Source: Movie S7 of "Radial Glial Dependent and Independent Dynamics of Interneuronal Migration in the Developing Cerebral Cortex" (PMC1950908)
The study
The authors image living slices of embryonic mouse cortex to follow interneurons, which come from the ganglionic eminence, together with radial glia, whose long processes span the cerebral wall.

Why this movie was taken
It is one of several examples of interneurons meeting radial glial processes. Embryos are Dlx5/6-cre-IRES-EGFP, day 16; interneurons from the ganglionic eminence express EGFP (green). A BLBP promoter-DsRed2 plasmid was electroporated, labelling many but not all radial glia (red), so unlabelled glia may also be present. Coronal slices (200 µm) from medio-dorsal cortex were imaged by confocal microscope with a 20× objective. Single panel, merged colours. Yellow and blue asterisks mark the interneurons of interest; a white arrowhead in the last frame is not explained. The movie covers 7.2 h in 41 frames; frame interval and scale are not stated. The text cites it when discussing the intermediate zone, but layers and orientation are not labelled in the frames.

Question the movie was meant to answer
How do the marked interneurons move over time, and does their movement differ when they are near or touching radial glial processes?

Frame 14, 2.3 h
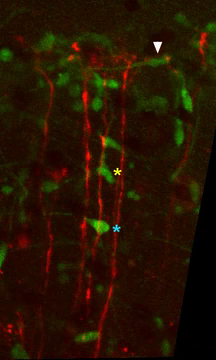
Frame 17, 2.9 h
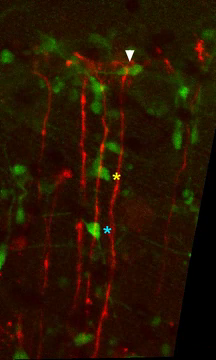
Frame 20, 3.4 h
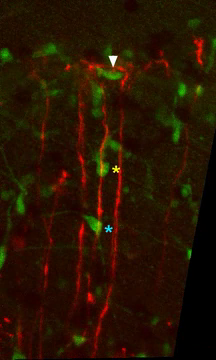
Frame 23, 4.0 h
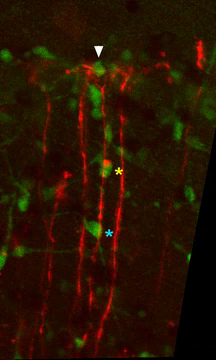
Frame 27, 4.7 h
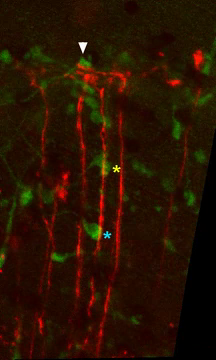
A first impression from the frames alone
An irregular DsRed2-positive bushy body appears, grows brighter and ends joined to a radial fibre. Seen: a faint DsRed2 patch at about 2.0-2.3 h becomes a bright irregular branched clump by 4.3-5.6 h. From about 6.3 h a rounder, diffuse soma-like part lies beside it, and by 6.7-7.2 h a clear straight process joins it to the forked glial fibre below. The notes do not mention it. Inference: it could be a DsRed2-inheriting newborn neuron with a branching tip, a translocating radial glial cell, a glial ending on a vessel, or a phagocyte that took up DsRed2. The blue-marked cell passes just deep to it at 6.1-6.8 h.

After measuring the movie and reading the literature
Bushy end of a glial fibre gradually brightens
One bushy red structure that seems to form in a brain slice is probably the irregular end of a glial fibre that was there all along and became easier to see, as did every other fibre measured, rather than a new cell that joins a fibre.

The first reader saw a red bush form between two glial fibres, gain a soma-like part and finally join a forked fibre. What the body is, and why it brightens, cannot be settled here: there is no z-stack and no marker. This is one body in one movie.

The bush is real. Its peak passes from z 1.3-4.2 in frames 1-8 to 10 at frame 9 and 69 at frame 37, with a nearly flat red background. Three parts of the story change.

First, the stalk does not come last. It is visible by frame 15 and present in 14 of 14 sampled frames from then on. Its far end is as bright as its middle when first seen, so I see no process growing up to meet the bush.

Second, the fork may be two fibres crossing: by about frame 24 two strands lie above the junction and two below. A true branch is not excluded.

Third, the soma-like lobe turns from patch to bar to faint triangle in frames 38-41, which a stable cell body would not do. But control fibres also change then, and overall the clump is no more changeable than controls. I do not claim motility.

Why does it brighten? All 11 of 11 other fibre segments brighten from frames 9-14 to 30-35, by 1.25-4.17 times; the clump's 3.8 times falls within that range. Most of the rise therefore needs no special event. I first blamed focus drift, but the fibres do not get narrower as they brighten, which speaks against simple focusing. DsRed2 build-up or slow drift through the slice both remain open. Against my reading, the clump's first rise, about sevenfold between frames 1-5 and 9-14, exceeds every control, so arrival or growth at the start is possible.

What is it? Movies S1 and S2 show irregular, branched glial endings, as do Fig 2A and Fig S1, though near the endfoot zone; none of the five movies opened showed a mid-depth bush fading in. A pre-existing glial ending is my leading reading at 55%. A newborn neuron is next (20%), weakened by no net ascent and no stable soma. A vessel ending (8%) is possible but no vessel is shown.

The paper's text passages and Figs 1-3 and S1 do not mention the body. Dynamic extensions along basal processes are already described (PMC7822038), as are growth-cone-like radial glial tips (PMC5004905). What remains is a single, modest case of a known kind.

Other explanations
(a) DsRed2-inheriting newborn neuron with a tufted leading process, 20%. For: radial glia produce neurons; process below; diffuse lobe. Against: no net ascent (half-max top y 167-174 throughout) and no stable soma.
(b) Real growth or arrival of a process tip into this place around frame 9, then general brightening, 10%. For: the early rise exceeds controls. Against: no progressive lengthening of the visible stalk.
(c) Perivascular ending, 8%. For: curved arms at frames 39-41, a lasting dark hole about 15-20 px away, glia-vessel contact known at E16.5. Against: no encirclement shown, no vessel marker.
(d) Translocating radial glia or early astrocyte, 4%. Against: no stable soma, no ascent.
(e) Phagocyte carrying DsRed2, 2%. Against: stays on a fixed stalk.
(f) Pure decoding or gain artefact, 1%. Against: flat background and over 30 consecutive frames.

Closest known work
Nearest: PMC1950908 (source, opened), branched, dynamic radial glial endfeet with the same label in Movies S1/S2; left as new is only one such body at mid-depth, seen once.
PMC7822038 (passages opened): states that basal processes show dynamic extensions along their whole length and complex marginal-zone branching; covers our reading generally.
PMC5004905 (passages opened): growth-cone-like tips of growing radial glial processes in explants, advancing 0.24 um/min; ours shows no advance.
PMC9974137 (passages opened): branched and unattached basal endfeet in fixed E16.5 cortex; not mid-depth time-lapse.
PMC3551952 (passages opened): radial glial fibres contact cortical-plate vessels at E16.5, fixed tissue; bears on the vessel rival.
PMC2976289: tried, not in the open collection.

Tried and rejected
Gain rise: rejected, background nearly flat. Focus drift as the main cause (my first draft): withdrawn, since widths do not narrow; frame-to-frame differences across structures do not correlate. A slow drift remains possible: the endfoot line moves about 32 px and a right-hand diffuse patch changes early. Excess motility: not established; late shape changes coincide with a drop in the neighbouring fibre (33 to 16) and in control similarity (0.74-0.80). Brightness correlations of 0.78-0.91 with fibres only reflect shared upward trends; one upper segment gave 0.03. Whole-frame registration was inconsistent. The fixed tip threshold in a check hit the box edge and was dropped. Vessel encirclement: not shown.

